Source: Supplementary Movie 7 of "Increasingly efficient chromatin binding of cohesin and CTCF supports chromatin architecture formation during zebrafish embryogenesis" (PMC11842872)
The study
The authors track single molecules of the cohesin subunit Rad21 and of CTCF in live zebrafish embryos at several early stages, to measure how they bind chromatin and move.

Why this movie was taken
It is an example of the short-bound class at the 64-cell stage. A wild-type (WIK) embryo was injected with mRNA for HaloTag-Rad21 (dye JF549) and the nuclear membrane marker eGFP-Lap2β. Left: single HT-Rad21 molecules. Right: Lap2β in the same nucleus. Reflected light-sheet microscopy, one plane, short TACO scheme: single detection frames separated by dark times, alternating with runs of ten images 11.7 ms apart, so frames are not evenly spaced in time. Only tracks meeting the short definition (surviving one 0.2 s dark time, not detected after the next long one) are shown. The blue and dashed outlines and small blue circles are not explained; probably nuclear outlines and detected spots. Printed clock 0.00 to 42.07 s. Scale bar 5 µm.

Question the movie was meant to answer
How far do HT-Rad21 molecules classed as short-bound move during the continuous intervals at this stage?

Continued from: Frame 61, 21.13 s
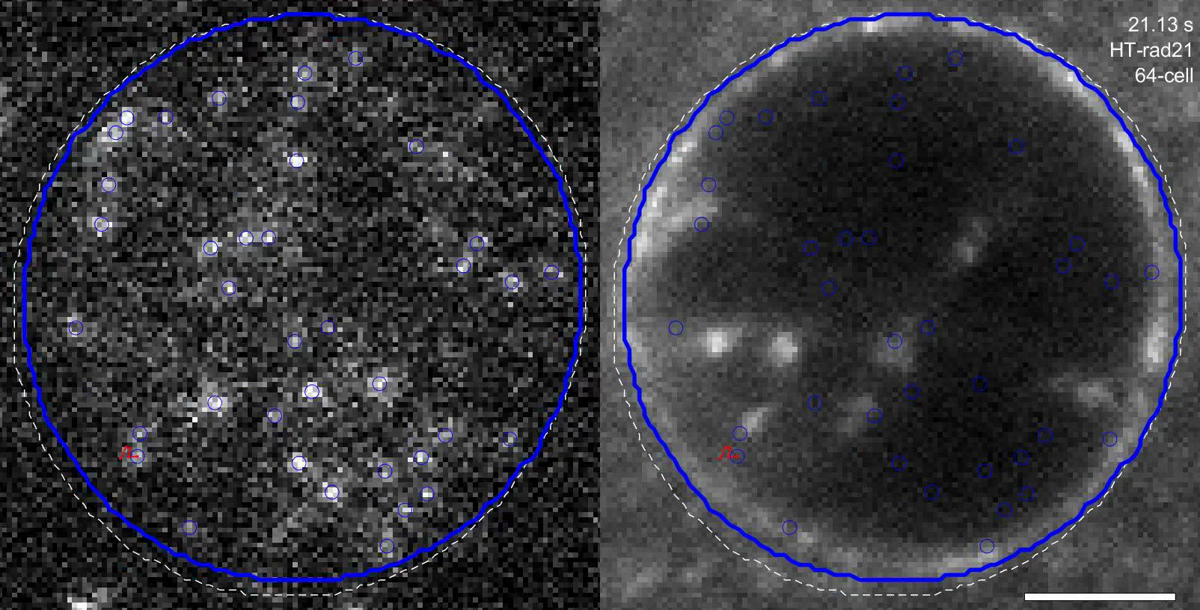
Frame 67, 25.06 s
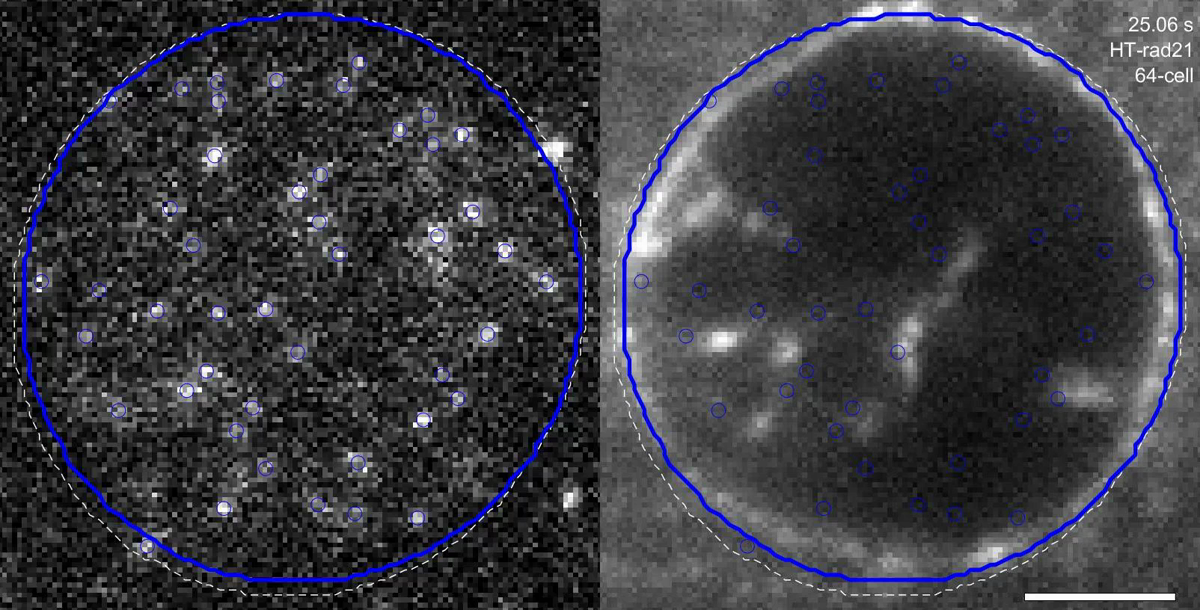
The lower-left Rad21 molecule does not stay confined, so it probably is not held at one chromatin site. Between 21.13 and 21.19 s its track advances inward by about 0.9 µm in mostly modest steps, ending roughly 1.4 µm from its start at 21.08 s; free protein at 3 µm²/s would typically cover about 1.1 µm in that time. It may have detached or may have been diffusing throughout, although linkage to neighbours remains possible. It is gone after the 3.9 s dark time, as the selection requires.

An unselected lower-central Rad21 molecule fits binding better: it stays within about 0.35 µm from 21.13 to 21.17 s, shifts about 0.4 µm, then barely moves. By 25.06 s it has no close counterpart, so release, bleaching or loss of focus is possible.

The Lap2β streak is again nearly continuous, over about 5 µm, so that fold probably moves in and out of the plane. The intact rim still indicates interphase.

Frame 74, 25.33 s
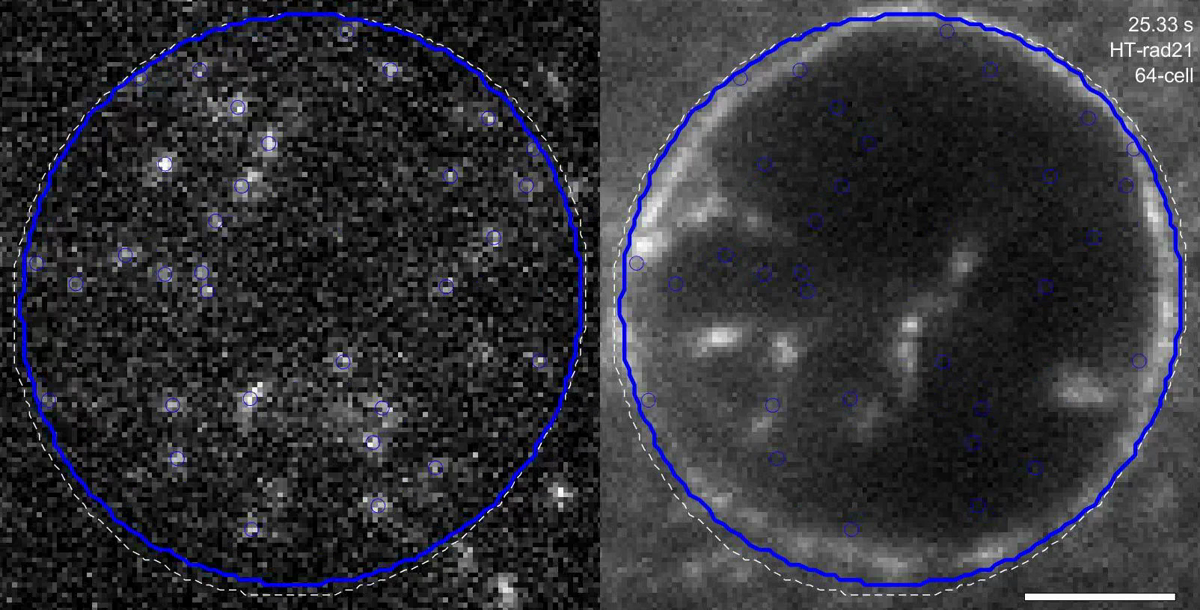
Rad21 is turning over across the 0.2 s dark time: no molecule qualifies as short-bound in this run, yet some move as if chromatin holds them. A bright lower-left-central signal stays within about 0.4-0.5 µm from 25.26 to 25.33 s, where free protein at 3 µm²/s would typically move about 0.9 µm. A spot lay about 0.4 µm away at 25.06 s, so it may already have been bound then, although fewer than one spot in ten would have so near a neighbour by chance. It dims after 25.31 s; two spots were detected there at first, so one labelled molecule may have left or bleached. An upper-left molecule similarly stays within about 0.5 µm from 25.27 s, without a close predecessor, so it may have just bound.

A lower-central spot instead shifts about 1.2 µm in 0.035 s, more like diffusion, although neighbours may have been confused.

The Lap2β image stays unchanged from 25.06 to 25.30 s, then switches at 25.31 s to a thinner, more broken streak. This supports repeated exposures, so Lap2β cannot time the fold's movement within the run. The rim is intact.

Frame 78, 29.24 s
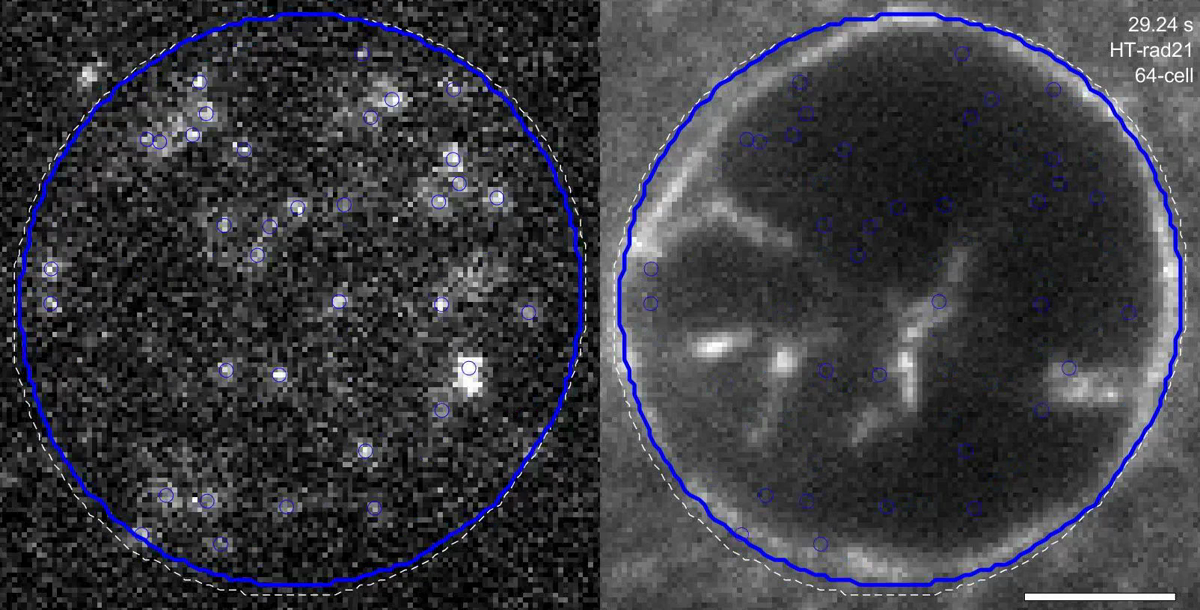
Rad21 continues to exchange, and the run ends with no molecule qualifying as short-bound. The unselected upper-left molecule I read as newly bound moves about 1 µm from 25.33 to 25.37 s, mostly in one direction; free protein at 3 µm²/s would typically cover about 0.65 µm, so it more likely left chromatin or was diffusing slowly. The lower-left-central signal looks better held: it remains within about 0.3 µm while dimming through 25.35 s, and has no counterpart within about 0.8 µm at 25.37 s, consistent with bleaching, release or loss of focus.

Neither is recognizable at 29.24 s. A very bright, roughly 1 µm Rad21 signal has appeared beside the right-hand Lap2β patch. It probably contains several molecules or a dye-labelled aggregate, and one image cannot show that it is a chromatin-bound cohesin cluster.

At 29.24 s, Lap2β in the upper-left fold runs inward from near the rim, and the right patch reaches toward the rim, supporting envelope folds or karyomere seams. The rim remains intact.

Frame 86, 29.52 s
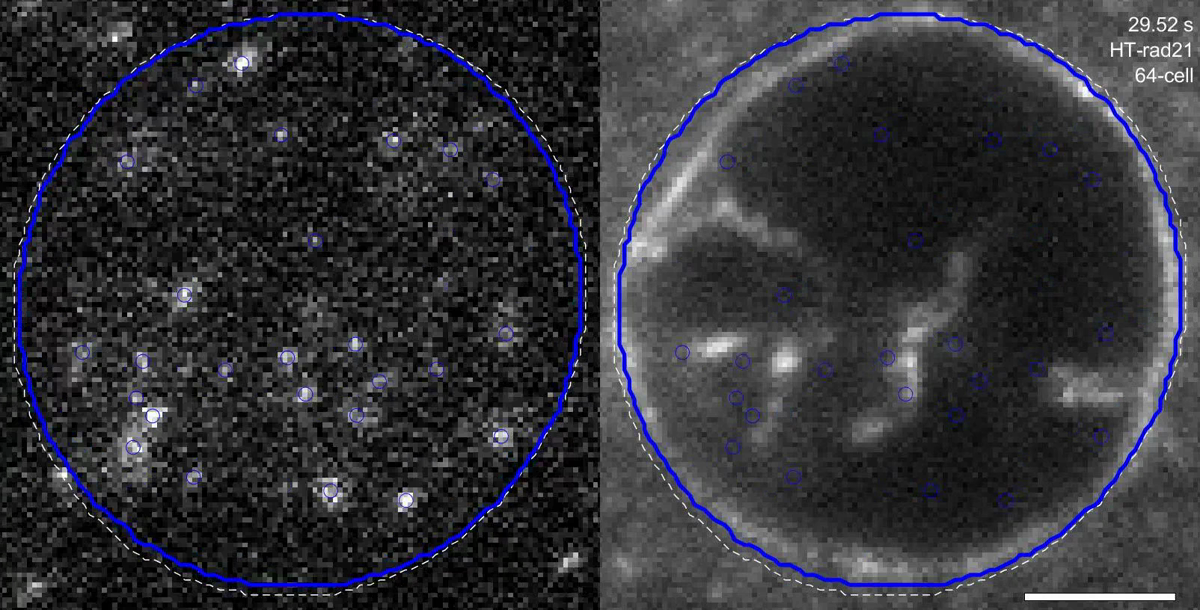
Rad21 keeps exchanging: no molecule qualifies as short-bound so far in this run, although several unselected ones move as if chromatin holds them. A left-central molecule, with no spot within about 2 µm at 29.24 s, stays within about 0.6 µm from 29.46 to 29.52 s. One just inside the upper rim does much the same, and a lower-central one keeps within about 0.2 µm from 29.48 s. Free protein at 3 µm²/s would typically move about 0.85 µm over the longer interval and 0.7 µm over the shorter, so brief binding is plausible but not proven.

The very bright Rad21 signal beside the right Lap2β patch is gone within 0.2 s, which argues against a stable chromatin-bound cluster and favours a passing group or aggregate. An upper-right pair likewise fades by 29.48 s, while a lower-left group brightens by 29.51 s, probably as molecules enter focus.

Lap2β folds barely change and the rim stays intact, so interphase continues.

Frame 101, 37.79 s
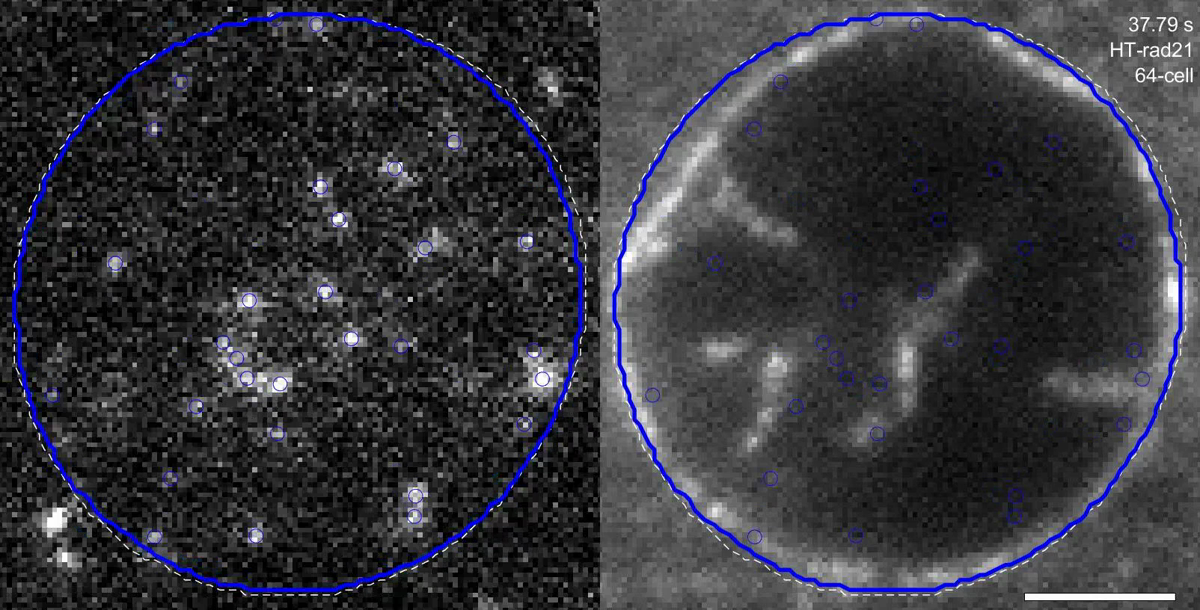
One Rad21 molecule, in the upper-right nucleus, now qualifies as short-bound, and it stays local without looking firmly held. From about 33.61 to 33.71 s it repeatedly doubles back within roughly 0.7 µm, then makes its largest step, about 0.7 µm, in the last image, still close to where it had been before. Free protein at 3 µm²/s would typically move about 1.1 µm, yet the individual steps (mostly 0.2-0.5 µm) are as large as those of free protein, so it may be loosely tethered, slowly diffusing or hopping between nearby chromatin sites. Links are also in doubt: its nearest spots before the 0.2 s dark time are about 0.7 µm away, and other Rad21 molecules lie as close as 0.5 µm. At 37.59 s, after the long dark time, nothing lies within about 1 µm of its last position, consistent with release, bleaching or loss of focus.

Among unselected Rad21, a bright lower-central spot stays within about 0.2 µm over three images and is gone by 33.65 s, as a very brief binding event or a molecule leaving the plane would be. A bright signal where the right Lap2β fold meets the rim at 37.79 s is so far seen only once.

Lap2β folds shift slightly, but the intact rim indicates continuing interphase.

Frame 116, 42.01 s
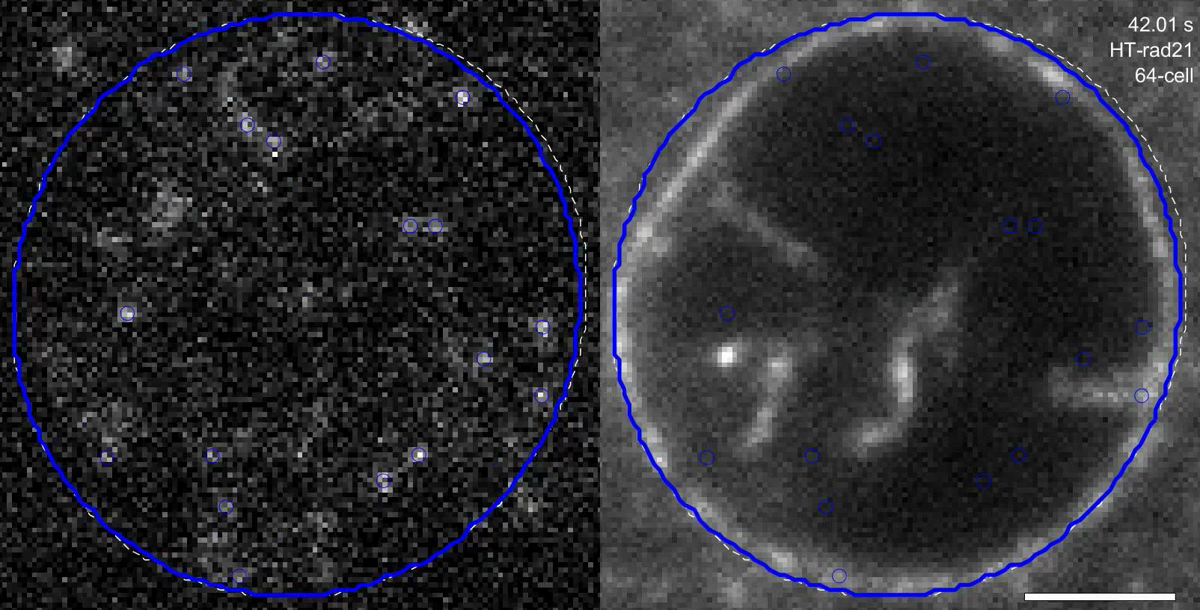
Rad21 keeps exchanging, and no molecule qualifies as short-bound in either the run from 37.79 s or the one now under way. The best candidate for binding is an unselected central molecule: a spot lay about 0.4 µm away at 37.59 s, it stays within about 0.35 µm from 37.79 to 37.85 s, where free protein at 3 µm²/s would typically move about 0.85 µm, and it then shifts by about 0.4 µm twice, reaching 0.7 µm across. It may have been bound and then loosened, or the last links may be to neighbours. It has no counterpart within about 1 µm at 41.77 s, so it may have been released, bleached or left focus.

The bright rim signal beside the right Lap2β fold vanishes within 0.02 s, favouring a passing molecule or aggregate. Several Rad21 molecules between the lower folds instead rearrange through 37.88 s, then thin out by 41.77 s, so this is probably a transient crowd rather than a stable cluster.

One lower-left Lap2β patch condenses and brightens while other folds shift slightly; the intact rim indicates continuing interphase.

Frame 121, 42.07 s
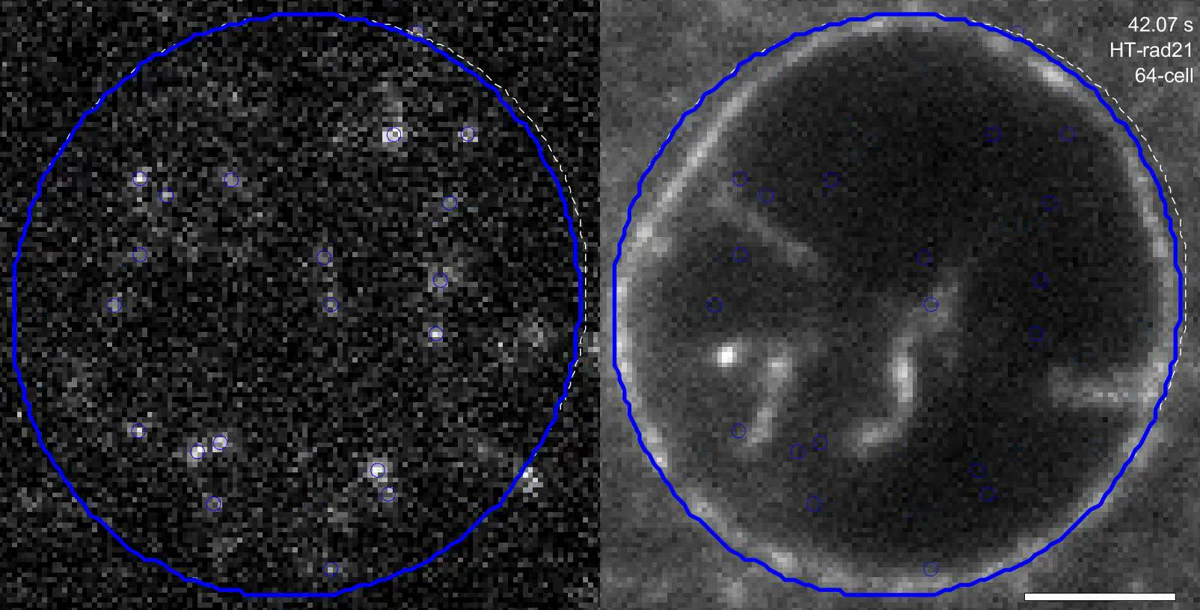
Rad21 still shows mixed mobility as the movie ends, and no molecule is selected as short-bound. One unselected molecule in the lower-central nucleus remains within about 0.6 µm from 42.01 to 42.07 s, where free protein at 3 µm²/s would typically move about 0.85 µm; that allows brief binding but also slow diffusion. With no later image, its release cannot be tested. A bright upper-left signal instead moves about 1.5 µm in 0.035 s, briefly splits in two and fades, more like passing molecules or an aggregate.

Across all runs, selected tracks spanned roughly 0.5-1.8 µm within about 0.1 s. Only two stayed below about 0.8 µm to the end, and taken together the selected molecules kept moving farther apart from their starting points through the run instead of levelling off, as bound ones should. The short-bound class here therefore probably mixes a few transient binding events with diffusion and mislinked neighbours.

Lap2β keeps an intact rim, so the nucleus stayed in interphase throughout these 42 s.

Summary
The cohesin subunit Rad21 exchanges quickly in this interphase nucleus, which runs largely on maternal supplies, and most detected molecules behave as free protein. Bound Rad21 should jiggle with chromatin; free Rad21 should cross or leave the focal plane within milliseconds. About 60 HT-Rad21 spots are present at 0.00 s, and across each 0.2 s dark time few keep their place more often than chance. The exception is the start: five molecules hold position from 0.00 s, against 0.5 expected by chance. One of them, near the lower-left rim and not selected, stays put until 4.38 s and is probably longer-bound. Eight molecules were selected as short-bound: three from 0.20 s, one in the run ending at 4.48 s, two at 8.55-8.66 s, one at 21.08-21.19 s and one at 33.61-33.72 s. Most step or drift away. None is recognizable after the next long dark time, which the selection requires, so unbinding cannot be separated from bleaching or loss of focus. Lap2β keeps an intact rim throughout, so the nucleus stays in interphase for 42 s, while internal membrane patches become longer folds in the imaged plane by 29.24 s.

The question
Partly answered. Within runs of about 0.1 s, selected Rad21 tracks spanned about 0.5-1.8 µm. Their pooled mean squared displacement rises from 0.10 µm² at 12 ms to 0.69 at 59 ms and 1.5 at 105 ms, without levelling off, as for diffusion at roughly 2-3.5 µm²/s. In the authors' companion movie of long-bound Rad21 at this stage, two molecules span only 0.2-0.3 µm per run and level off near 0.015 µm². Two selected molecules come closest to that: the lower-edge one, within 0.1 µm until 0.28 s before moving 1.3 µm, and the upper one in the same run (0.5 µm). The upper-right one at 33.6 s stays within 0.8 µm but takes steps as large as free protein. The others reached about 1-1.8 µm. Links across the 0.2 s dark time are weak here, because about one unrelated spot in five lies within 0.7 µm. Free molecules linked by chance, slow diffusion, or binding followed by release could all contribute. In mouse stem cells, overexpressed Rad21-Halo is mostly unbound, probably because it lacks cohesin partners, and free endogenous Rad21 diffuses at about 1.5 µm²/s (PMC5446243); excess HT-Rad21 from injected mRNA could act likewise. Eight tracks in one nucleus cannot give a reliable displacement for true short binding.

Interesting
First, Lap2β patches at 0.00 s become connected folds by 29.24 s and persist at 42.07 s. The upper-left fold meets the rim beside a stretch of envelope that flattens inward by about 0.7 µm, and the imaged nucleus becomes about 0.7 µm taller. Incompletely merged karyomeres in a growing nucleus could explain this; so could axial drift. Confidence is moderate for seams, low for growth. Rapid volumetric imaging of Lap2β and DNA from mitotic exit would test both.

Second, detected Rad21 falls from about 64 spots at 0.00 s to about 20 at 42.07 s. In most cycles the number drops within the 0.1 s run (for example 62 to 46, and 44 to 29) and partly recovers during the dark time. Bleaching in the light sheet, with replenishment by unbleached molecules diffusing in, is the likeliest cause. Confidence is high in the fall and moderate in this cause. Varying laser exposure and imaging HaloTag-NLS would help.

Third, a bright Rad21 signal sits beside the right Lap2β patch throughout 0.00-0.30 s, and bright signals reappear by that fold at 29.24 and 37.79 s, then vanish within 0.2 and 0.02 s. They may be aggregates or several molecules near membrane. From 25 s on, however, Rad21 spots coincide with the folds about half as often as expected from rotated positions, so Rad21 does not generally gather there; the folds may instead exclude it. Confidence in any association at the right fold is low; dye-only controls and two-colour Rad21 labelling would test it.

